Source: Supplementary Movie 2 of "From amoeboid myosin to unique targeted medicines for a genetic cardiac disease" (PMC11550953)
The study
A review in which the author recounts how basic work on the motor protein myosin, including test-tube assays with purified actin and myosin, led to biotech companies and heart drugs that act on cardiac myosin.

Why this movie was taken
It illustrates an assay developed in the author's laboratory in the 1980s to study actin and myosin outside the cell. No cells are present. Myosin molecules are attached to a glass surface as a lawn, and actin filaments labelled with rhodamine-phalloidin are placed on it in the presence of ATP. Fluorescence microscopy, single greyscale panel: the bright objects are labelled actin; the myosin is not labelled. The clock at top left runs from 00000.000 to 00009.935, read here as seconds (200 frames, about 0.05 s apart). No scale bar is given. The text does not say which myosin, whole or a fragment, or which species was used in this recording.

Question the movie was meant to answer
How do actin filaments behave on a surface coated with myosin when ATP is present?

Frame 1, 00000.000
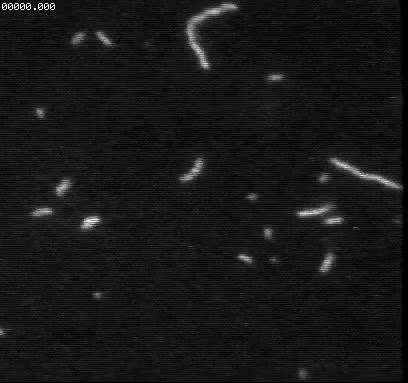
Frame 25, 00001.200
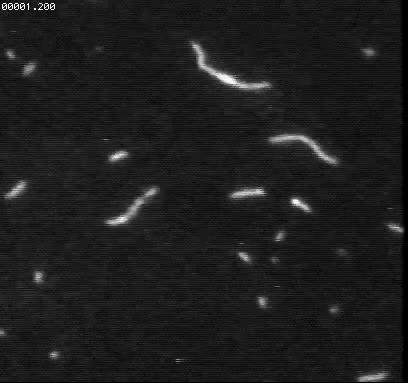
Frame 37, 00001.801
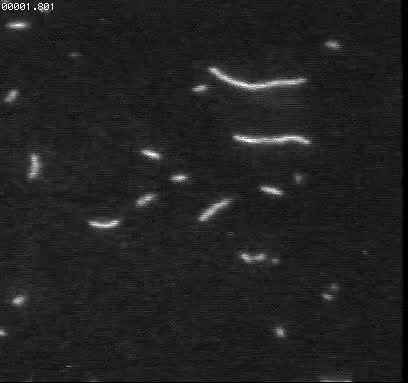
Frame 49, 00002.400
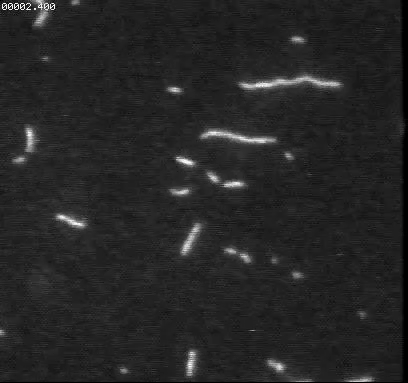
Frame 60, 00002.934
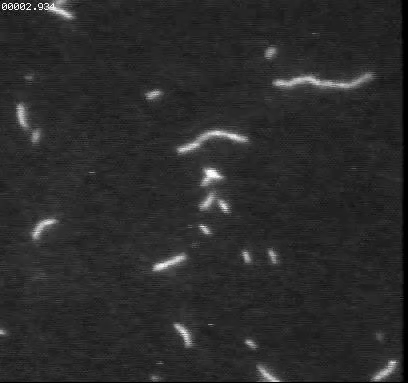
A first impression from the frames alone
Gliding paths seem to share a handedness: most large turns are counterclockwise as displayed. Seen: the central long filament heads left, then down, right, up-right and nearly up, a counterclockwise sweep of well over half a circle in 10 s. The upper long filament's body and path record left, down, right, up-right, the same sense. A mid-length filament goes from left to down-right. One from below goes from up to left to down-left. The lower-right filament goes from left to down. One at upper right goes from up-left to down. The lower-left knot also curls counterclockwise. Counterexamples exist: the filament entering at the top turns clockwise from down to up-left, and the filament deflected near 8.6 s also turns clockwise. Known: actin is helical, gliding filaments can rotate about their axis, and some class I myosins drive handed circling. Free thermal bending of the tip predicts equal left and right turns. Inference: an off-axis stroke or filament twirling may bias where the tip is recaptured. The notes explain each turn by unbiased tip wandering and never tested the sign. The sample is small and judged by eye, and the display could be mirrored.

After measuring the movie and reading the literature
Gliding actin filaments show no established turning handedness
In this 10-second film 10 of the 14 most strongly turning actin filaments turn left, but over all 51 tracked filaments the split is 29 left to 22 right, which random wandering can give in a single field.

The deciding tests, a second field from the same preparation with known image orientation and a measure of axial rotation, cannot be run: the paper's other movie is a dividing cell. What follows rests on one field of 51 filaments.

Actin filaments on a myosin lawn are pushed along their own length. The free leading tip bends thermally before the next motor catches it, so the tip's wandering sets the path (established knowledge). If myosin also pushed sideways, all paths might bend one way. The first reader thought they did.

What was seen is partly right. The central long filament swings from up-left, through down and right, to nearly up: +140 degrees free of contact and about 260-277 degrees in all. The upper long filament also turns counterclockwise. Of 14 filaments with net turns above 45 degrees, 10 are counterclockwise.

The wider claim does not hold up. Counting every traceable filament once, 29 of 51 turn counterclockwise, and mean curvature is 0.088 degrees per pixel, p = 0.20. The tilt sits in the longer filaments, 16 of 24; in the shorter ones it is 13 of 27. The long group taken alone is nominally significant (p = 0.013 to 0.033), which speaks against my reading. But the split was chosen after the fact: corrected p = 0.083, and long and short filaments do not clearly differ (p = 0.07). An unbiased random walk gives as large a pooled tilt 7% of the time, and as uneven a split of all large turns 12-14% of the time. Unbiased synthetic movies gave splits such as 1 to 8.

The tracker was not blind: built-in curvatures of 0.5 or 1 degree per pixel came back with the right sign and most of the size. Strong circling would have been obvious. A tilt below about 0.19 degrees per pixel would often be missed, and every whole-field variant leans counterclockwise by about 1.3 to 2.3 standard errors, so a weak bias remains open.

Published work fits the ordinary reading. In the same assay Chara myosin XI bends paths by 18 degrees per micrometre, while skeletal myosin II runs nearly straight, 0.47 with a spread of 8.8. Myosin II can rotate filaments about their long axis, a different motion from a curved path. The source paper says nothing about turning in the passages read.

Myosin type, scale and mirror state are unknown here, so even a real tilt would have no molecular hand. I conclude ordinary tip wandering, about 82% likely.

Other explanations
(1) A true but weak chiral bias from an off-axis stroke or twirling: about 12%. For: 16 of 24 longer filaments CCW, p 0.013-0.033 uncorrected. Against: 13 of 27 shorter ones CCW, though tip capture should act on them too (inference); p 0.083 after cutoff correction. Not tested: axial rotation, other fields, known image parity. (2) Strong handed circling as with some class I or XI myosins: about 1%. Chara myosin XI gives 18 deg/um; assuming 4-5 um/s for 54 px/s (no scale bar), the value here is about 1-1.5 deg/um. (3) Contact steering or linking errors biasing turns: about 4%. Contacts were cut and other cuts did not remove the tilt, but light contacts may be missed and automatic joins were not all checked by eye. (4) Drift, flow or pixel-shape artefact: about 1%. Stuck spots do not move; non-square pixels cannot create a net sign.

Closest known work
PMC12867714 (opened, passages read) is nearest: signed path curvature in the standard gliding assay. Chara myosin XI 18 +/- 6.3 deg/um clockwise from the myosin side (112 filaments); rabbit skeletal myosin II 0.47 +/- 8.8 deg/um, nearly straight. Same: assay, measure, wide spread around near zero for myosin II. Differs: known viewing side and scale there; unknown myosin, scale and parity here. Nothing is left as new. PMC10646037 (opened): myosin IC drives left-handed axial rotation, cites the same for myosin II, and separates it from circular paths. PMC10374968 (opened): myosin ID gives leftward circles, attenuated by rigid attachment to nitrocellulose. PMC3413815 (opened): review noting the link between filament persistence length and winding paths in this assay; no sign test in those passages.

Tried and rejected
The >=25 px subset (p 0.027 sign-flip, 0.013 and 0.033 random-walk) was not taken as proof: the cutoff was chosen after seeing the data, corrected p 0.083. The >=100 px path subset (p 0.03) has the same problem. A first unbiased synthetic movie gave -0.12 (mean -0.10, SEM 0.05), which looked like tracker bias; twelve more averaged -0.036, SD 0.095, compatible with none. Drift and speed anisotropy were checked and rejected. Some automatic joins may be wrong, so segment counts are given too; filaments leaving and re-entering may be counted twice. Tests that could not be run: a second gliding field, known image parity, axial rotation by polarised fluorescence.

